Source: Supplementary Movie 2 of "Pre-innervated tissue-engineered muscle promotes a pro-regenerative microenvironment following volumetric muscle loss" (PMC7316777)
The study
The authors grow skeletal muscle cells together with spinal motor neurons to make engineered muscle that already contains neurons, compare it with muscle cells alone in culture, and implant it in a rat model of severe muscle loss.

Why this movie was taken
It belongs to the first step, in which the coculture was set up in ordinary tissue culture dishes and watched live before moving to aligned nanofibre sheets. Mouse C2C12 myoblasts were first differentiated into myotubes, then motor neurons from the spinal cords of embryonic day 16 rats were added. The authors' description says that the movie shows a motor neuron-myocyte coculture and concerns a single myotube; nothing in the frames labels it. The image is greyscale and appears to be transmitted light, with no fluorescent marker. It is a single panel with no clock or scale bar; frame interval, duration and magnification are not stated. A fine line pattern suggests a screen was filmed, and the framing and magnification differ between the first and last frames, so shifts of the whole view may come from the camera.

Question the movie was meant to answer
What, if anything, do the cells in this living coculture do over the recording, and which of them do it?

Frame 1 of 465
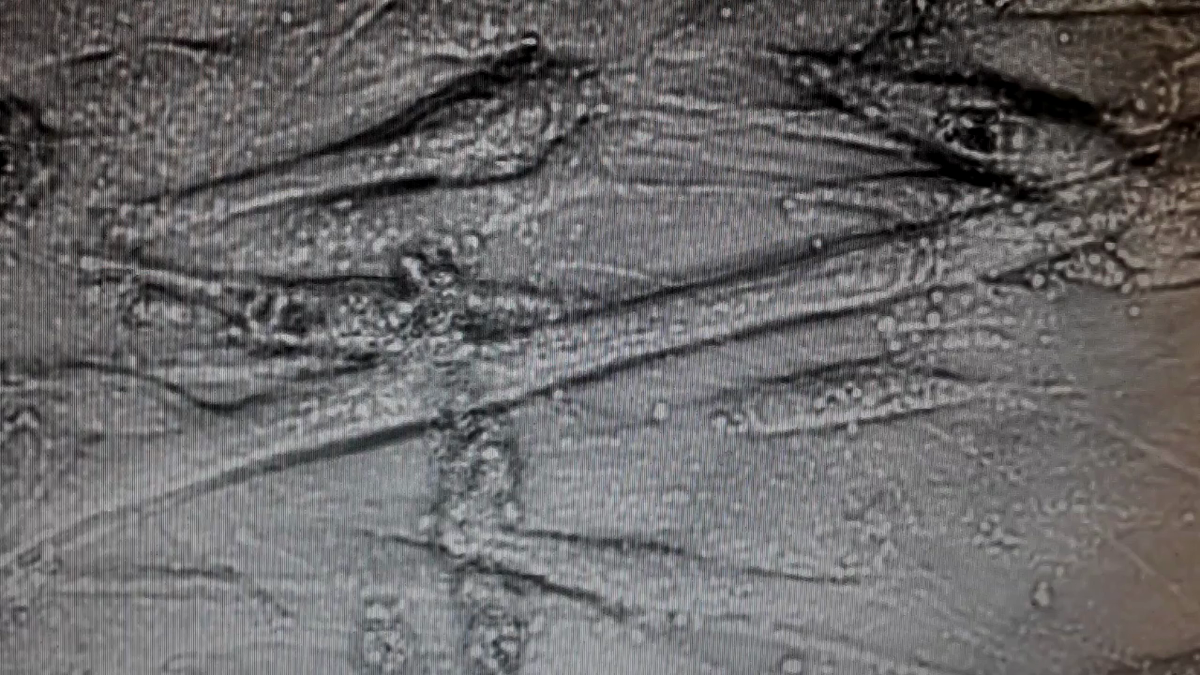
This culture pairs the two halves of a motor unit. Mouse C2C12 myoblasts have fused into myotubes, long multinucleated fibres that assemble sarcomeres, and rat embryonic spinal motor neurons have been added to grow axons onto them. In mature muscle, the axon terminal releases acetylcholine, which opens receptors on the fibre. The membrane depolarises, the sarcoplasmic reticulum releases calcium, and actin and myosin shorten the cell. The movie asks whether any cell here gets as far as moving. Movement alone would not prove neural drive, because C2C12 myotubes can also twitch spontaneously once their excitation and contractile machinery matures.

The muscle cells have clearly elongated: one long, nearly parallel-sided cell spans most of the field, as expected of a fused myotube, among shorter spindle-shaped and tapering neighbours that lie in roughly similar directions. Granular, clumped material crosses this myotube and adjoins a neighbouring cell. It may include neuronal cell bodies, but dying or unfused cells and debris would look similar without a marker, and the fine processes nearby cannot be assigned to axons. Sarcomere striations and synapses are not resolved, so the still establishes differentiated shape and close packing, but neither contractile activity nor innervation. Which cell, if any, is active must come from later frames.

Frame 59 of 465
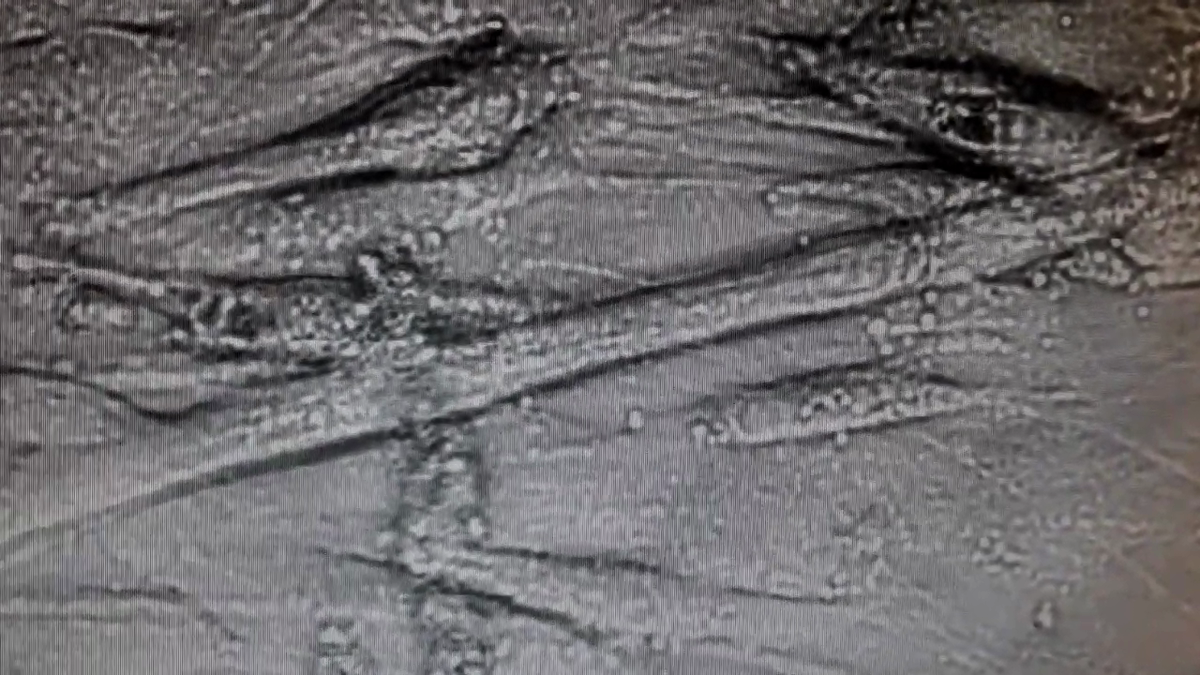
The long myotube contracts twice between these frames. First, around frames 22 to 28, its two halves draw toward each other: material near the clump moves along the fibre one way, the curved bands near the far end move the other way, and a zone just beyond the clump stays almost still between them. That stretch shortens by about 2%, and the middle of the fibre thickens by roughly a twentieth as its lower edge bows outward. It largely relaxes by frame 29, contracts again from frame 36, is still about half shortened at 43 to 49, and then lets go. The slow spreading of the whole field is the camera's rising magnification; against it, the vesicle-filled spindle cell and the beads beside the far end barely move.

Shortening, thickening and recoil in one cell fit a twitch: calcium released from the sarcoplasmic reticulum frees actin for myosin, and reuptake ends the pull. Calcium was not measured. The last stretch toward the crowded far end is pulled longer meanwhile, so its attachment there holds while the contracting part stretches it. The cell image changes only about every seven frames, probably the refresh of the filmed screen, so the speed of rise and fall is not resolved. Nor is the trigger: a motor axon or the myotube's own excitability could start it.

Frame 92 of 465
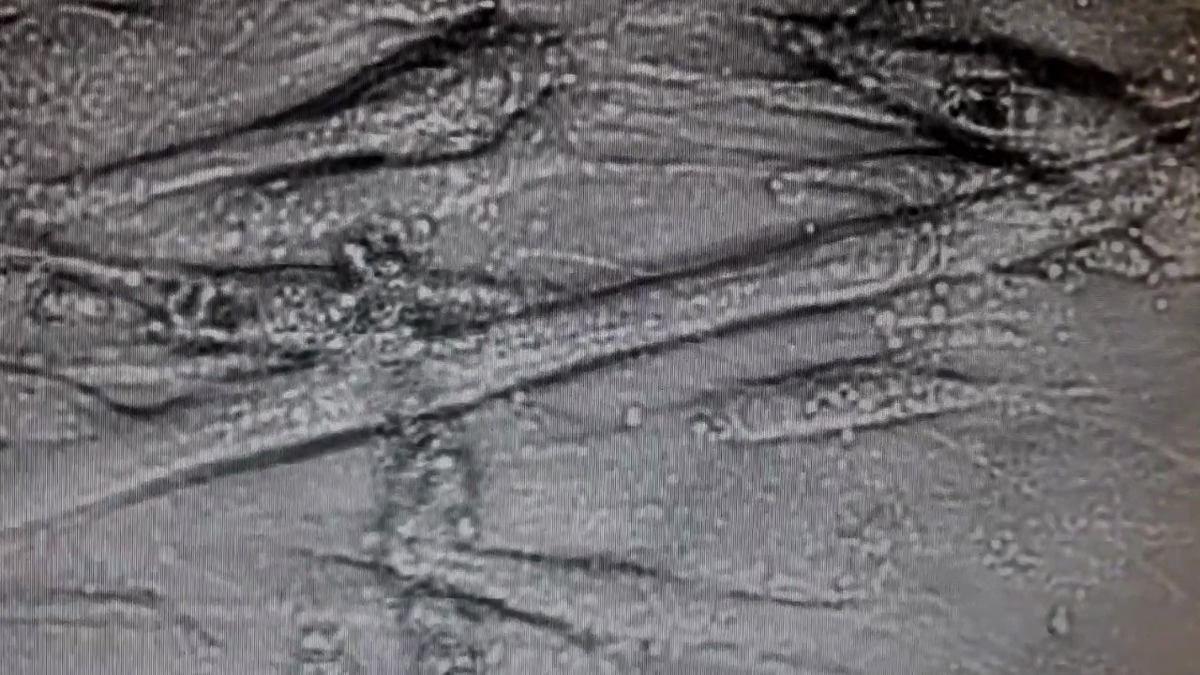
The myotube is at rest between contractions. After the two twitches before frame 59, no new shortening appears in it or in its neighbours. A small remnant, about a tenth of the earlier shortening, fades over these frames while the far-end bands creep back outward. That slow tail probably reflects elastic recoil of the attached ends and the last slack leaving the cell, after calcium has fallen low enough to stop myosin pulling on actin.

The granular clumps touching the fibre and the blunt-ended cell nearby keep their internal arrangement, and cells and loose particles spread apart together through rising magnification. This is therefore a pause in an active fibre, not evidence that it cannot contract. The pause does not reveal the trigger: a motor neuron may have stopped firing, or a self-exciting myotube may be between discharges. Neuronal firing that failed to move the muscle would be invisible here.

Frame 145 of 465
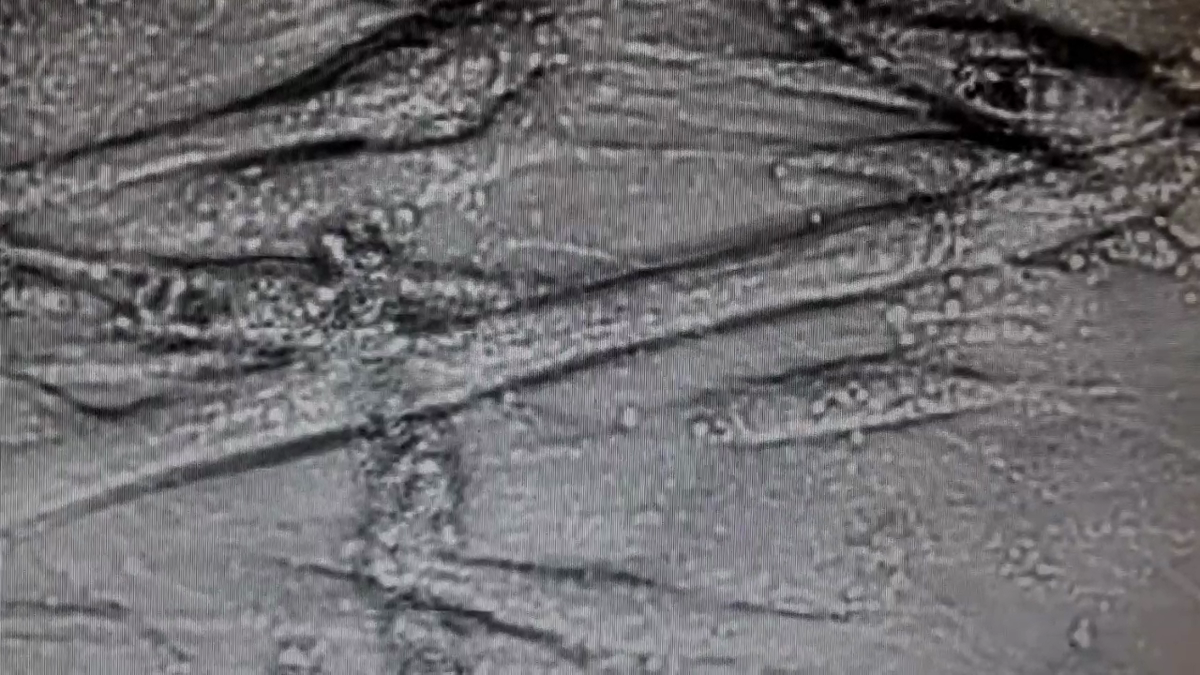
The long myotube contracts twice more, and the second contraction starts before the first has worn off. It shortens by about 1% at frames 100 to 106, deepens to about 1.7% by 107 to 114, and half relaxes. A stronger contraction of about 2.3% follows at frames 121 to 128. Each time the fibre near the clump and the curved bands near the far end converge, the lower edge bows out, and the clump is spread slightly across the thickening fibre. By frame 129 most of the shortening has gone, with a small tail fading toward 145.

A second pull added to an unfinished first one is what summation looks like: calcium released again before all of it has been pumped back would let more cross-bridges act at once. That is an inference from the movement, as calcium was not measured. The spindle cell below and the upper neighbour hardly move, so the force arises in this one fibre. It slides and softens its granules because the cytoplasm itself is being carried along. Pairing of contractions could come from a burst in a motor axon or from repetitive discharge of the myotube alone.

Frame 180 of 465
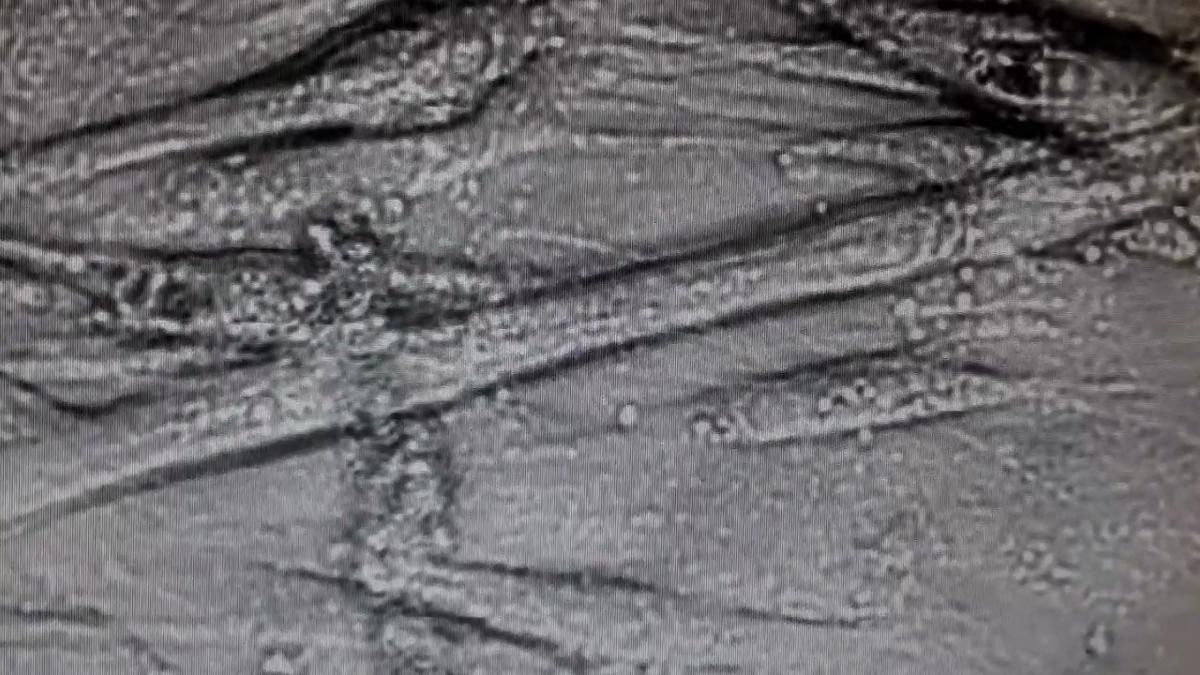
The long myotube contracts once during this interval and is nearly back at resting length by frame 180. It shortens by about 1.2% at frame 157, deepens to about 1.6% from 163, and releases abruptly at 171. This is a weaker contraction than the preceding one. The material beneath the clump and the bands near the far end again converge while the middle thickens, so the softened granules accompany real sliding of the cytoplasm. The clump moves with the fibre's surface, whereas the spindle cell below and the upper neighbour stay almost still.

The contraction probably follows a smaller or briefer calcium release, with fewer cross-bridges engaged, though sparse refreshing of the image could also miss a stronger peak. The ends remain attached, so the contracting part shortens by stretching the last part of the fibre near the crowded end. The build-up in two steps could again be two closely spaced activations. Whether a motor axon delivers them or the myotube fires spontaneously cannot be told from movement.

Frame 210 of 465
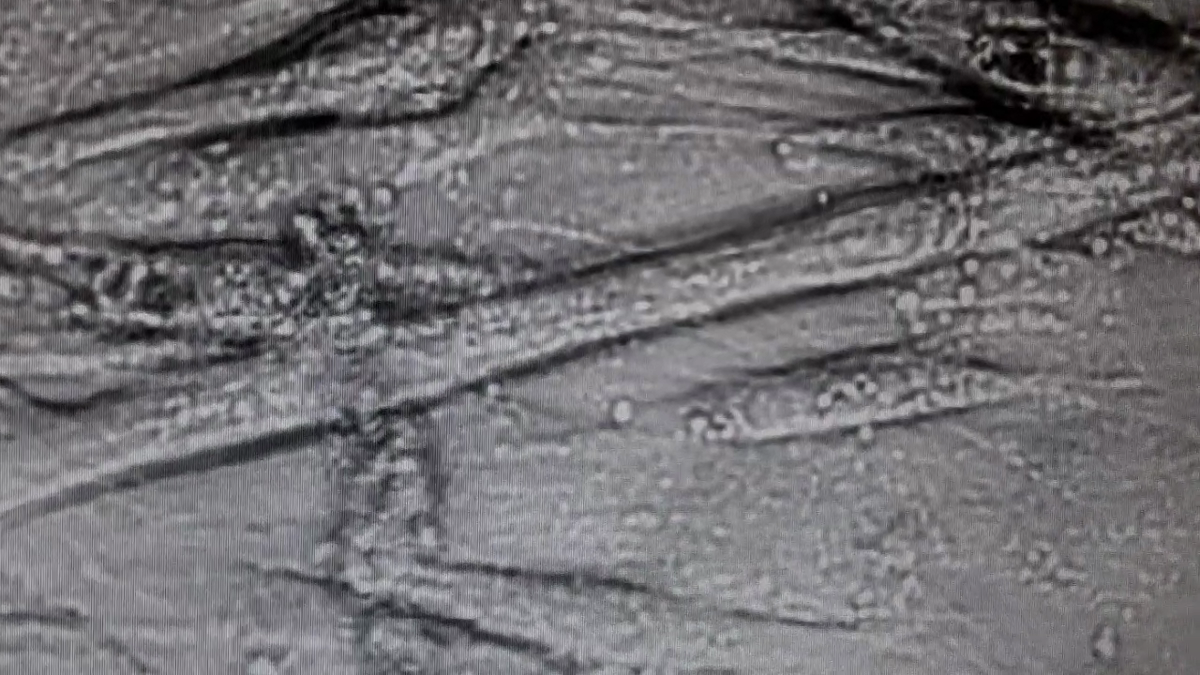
The long myotube stays at rest through this interval, having relaxed from the contraction that ended near frame 171. Its edges stay straight, and the granular clumps lying across it keep their spacing to the fibre, to the cell above and to the loose particles beyond it. The remaining displacement grows outward across the whole field, as in the earlier camera changes, and the far-end bands make no excursion along the axis.

This is a longer pause than the gap between paired contractions, so the fibre's activity is irregular rather than a steady beat. Probably the membrane is at rest and cytosolic calcium is too low for myosin to engage actin. A softened texture returns briefly in a neighbouring cell without any movement, so texture alone is a poor sign of activity; the inward sliding of both halves of the fibre is the reliable one. Silence here fits either a quiet motor neuron or a myotube between its own discharges.

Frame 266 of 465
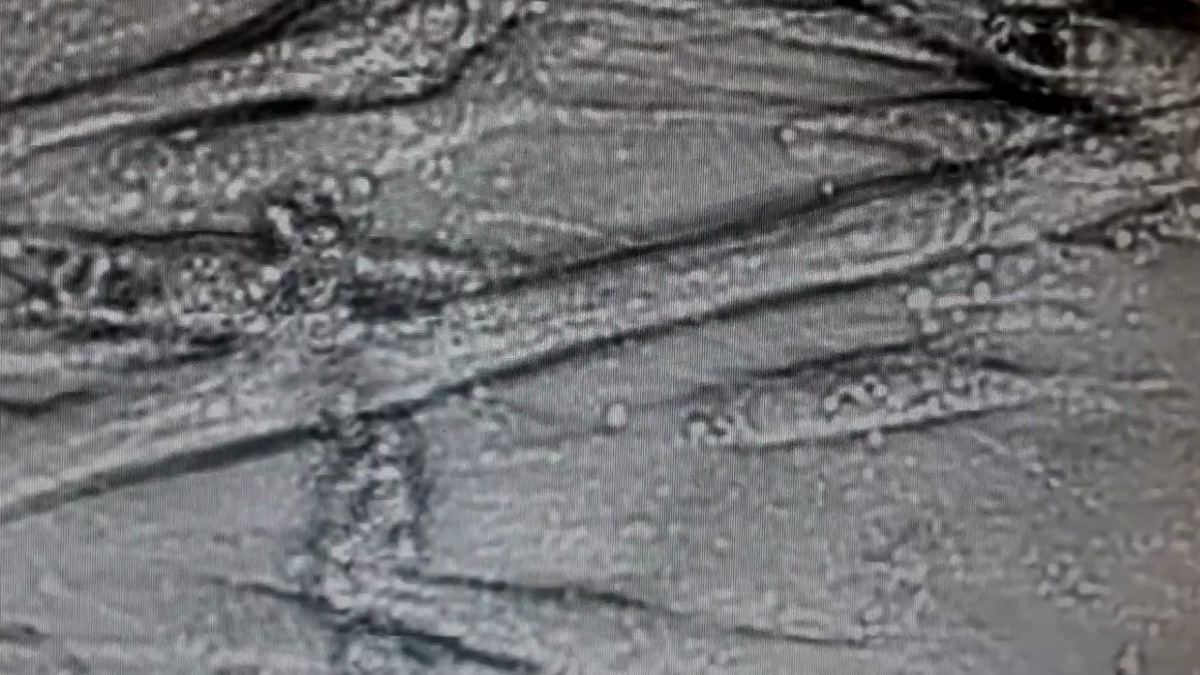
After its pause, the long myotube contracts twice. From frame 227 it shortens by about 2.2%, with the bands near the far end and the material near the clump sliding toward each other and the middle widening by about a twentieth. It relaxes in two stages after frame 233 and is near its resting length by 241. A second contraction of about 2.3% runs from frame 255 to 262; at 266 about a fifth of it has still to relax.

The two are nearly equal in strength, so the contractile machinery recovers between them: calcium is probably pumped back far enough for a comparable new release. The part of the clump above the fibre is pushed outward as the fibre thickens, and the part on the fibre shifts with it, so the clump adheres to this cell. The spindle cell, the beads near the far end and the loose particles scarcely follow, which places the force in this fibre. A tapering neighbour against its upper border is displaced by about a third as much, probably dragged through contact. None of this identifies the trigger.

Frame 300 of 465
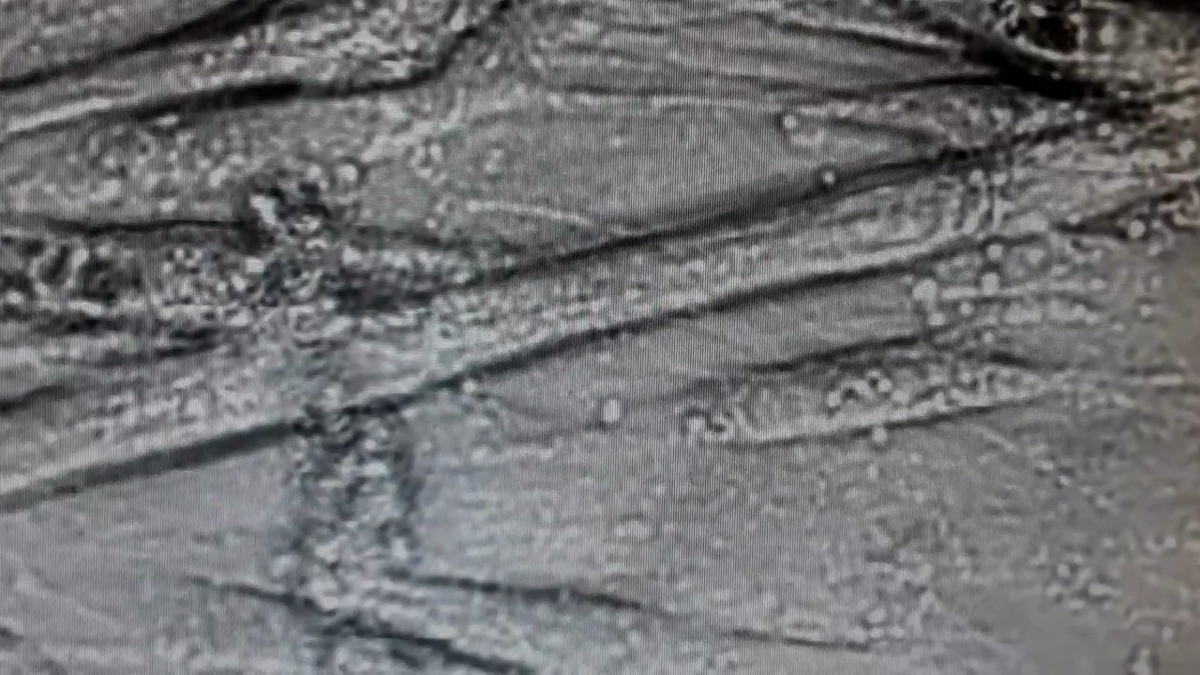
The long myotube contracts again almost at once, from frame 269 to 275, before the previous shortening has fully relaxed. The total is the largest so far, about 2.5% below resting length. It then releases in stages: about a third of the shortening remains until frame 282, and most of that is gone by 283. The fibre near the clump and the bands near the far end converge on the still zone between them, and the lower edge bows out and returns, while the spindle cell and the beads stay almost in place.

Activation on top of unfinished relaxation probably adds force because some calcium, or some stretch in the elastic ends, is left from the contraction before. The staged release fits reuptake of calcium by the sarcoplasmic reticulum with elastic recoil of the attached ends, though the image refreshes too seldom to time it.

The rest of the interval is quiet, with magnification alone spreading cells and particles apart. A short burst followed by a pause could reflect a bursting motor axon or an excitable myotube firing by itself.

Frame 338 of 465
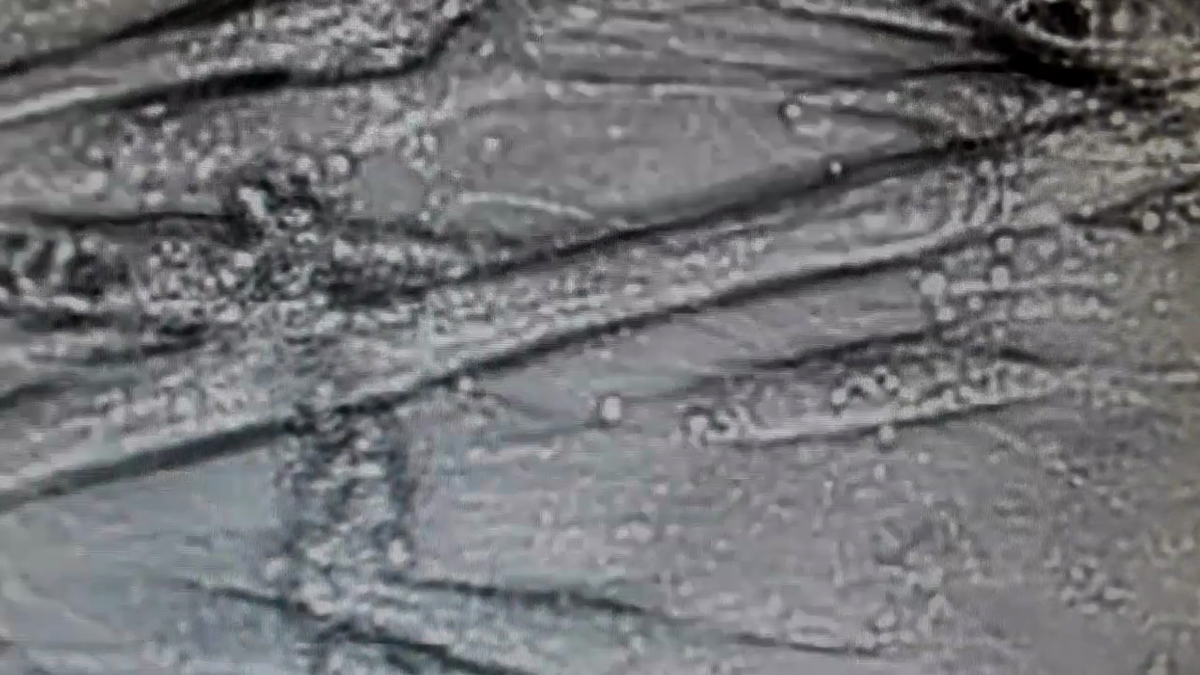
The long myotube contracts once in this interval and is back near rest by frame 338. It shortens by about 1.6% at frames 312 to 318, is still about half shortened at 319 to 325, and releases by 327. The granules beneath the clump slide along the fibre and the far-end bands slide to meet them, so the smearing seen there goes with real movement. The overlying clump shifts slightly with the widening fibre, and the spindle cell below does not follow.

Calcium release would let myosin slide actin and drag the cytoplasm lengthwise, with reuptake by the sarcoplasmic reticulum giving the slower recovery. The attached ends limit the change in outline, because the contracting stretch shortens partly by lengthening the last stretch near the crowded end. This contraction is weaker than the pair before it, so successive activations do not recruit the machinery equally, unless the peak fell between image refreshes. The neighbours' quiet points to activation confined to one cell. It could come from a motor axon or arise spontaneously, as C2C12 myotubes left to differentiate can contract alone [PMC6555731]; nothing here separates the two.

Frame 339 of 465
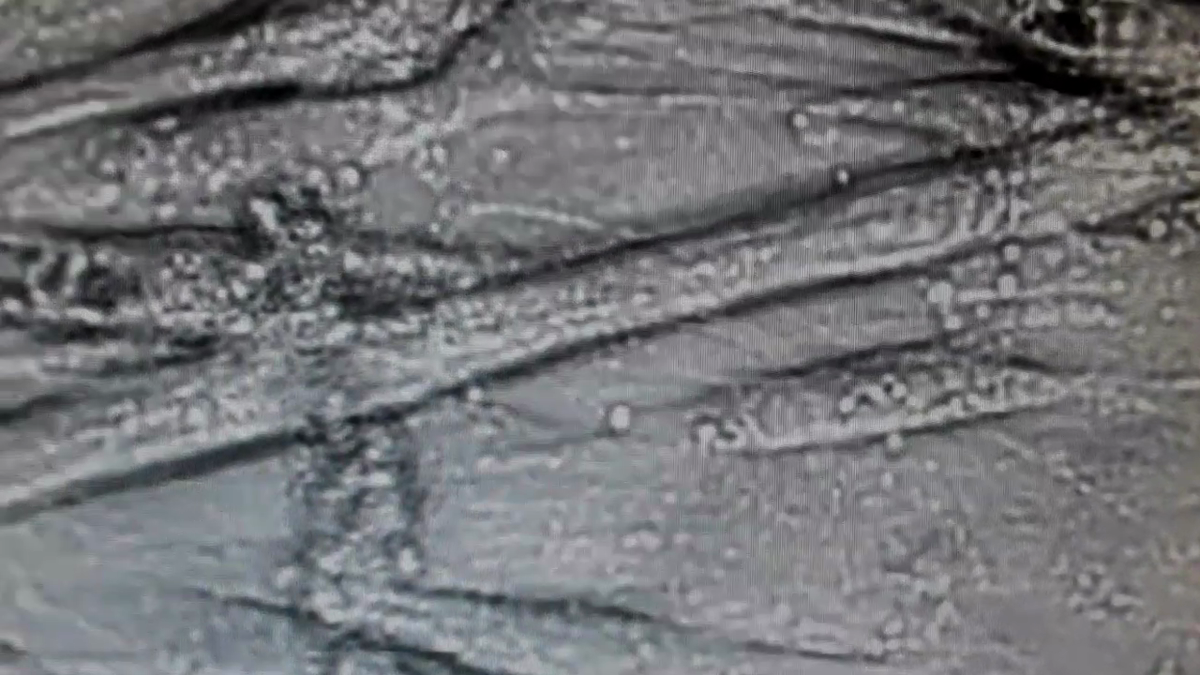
No muscle cell contracts across this single-frame step. The long myotube, its neighbours, the granular clump and the loose particles all jump together, with a slight turn of the whole view. A twitching fibre would shift against detached particles and neighbouring cells, as this one does during its contractions, so this is best read as a knock to the camera or dish. The granules beside and beneath the clump keep their order, and the fibre keeps its width and straight edges.

The myotube is therefore still at the resting length it regained after the contraction of frames 312 to 325, probably with too little cytosolic calcium to engage myosin. A motor axon could be firing without reaching its threshold, but that would be invisible here. The jump is useful as a contrast: whole-field motion leaves the spacing along the fibre unchanged, whereas the earlier contractions brought its two halves together.

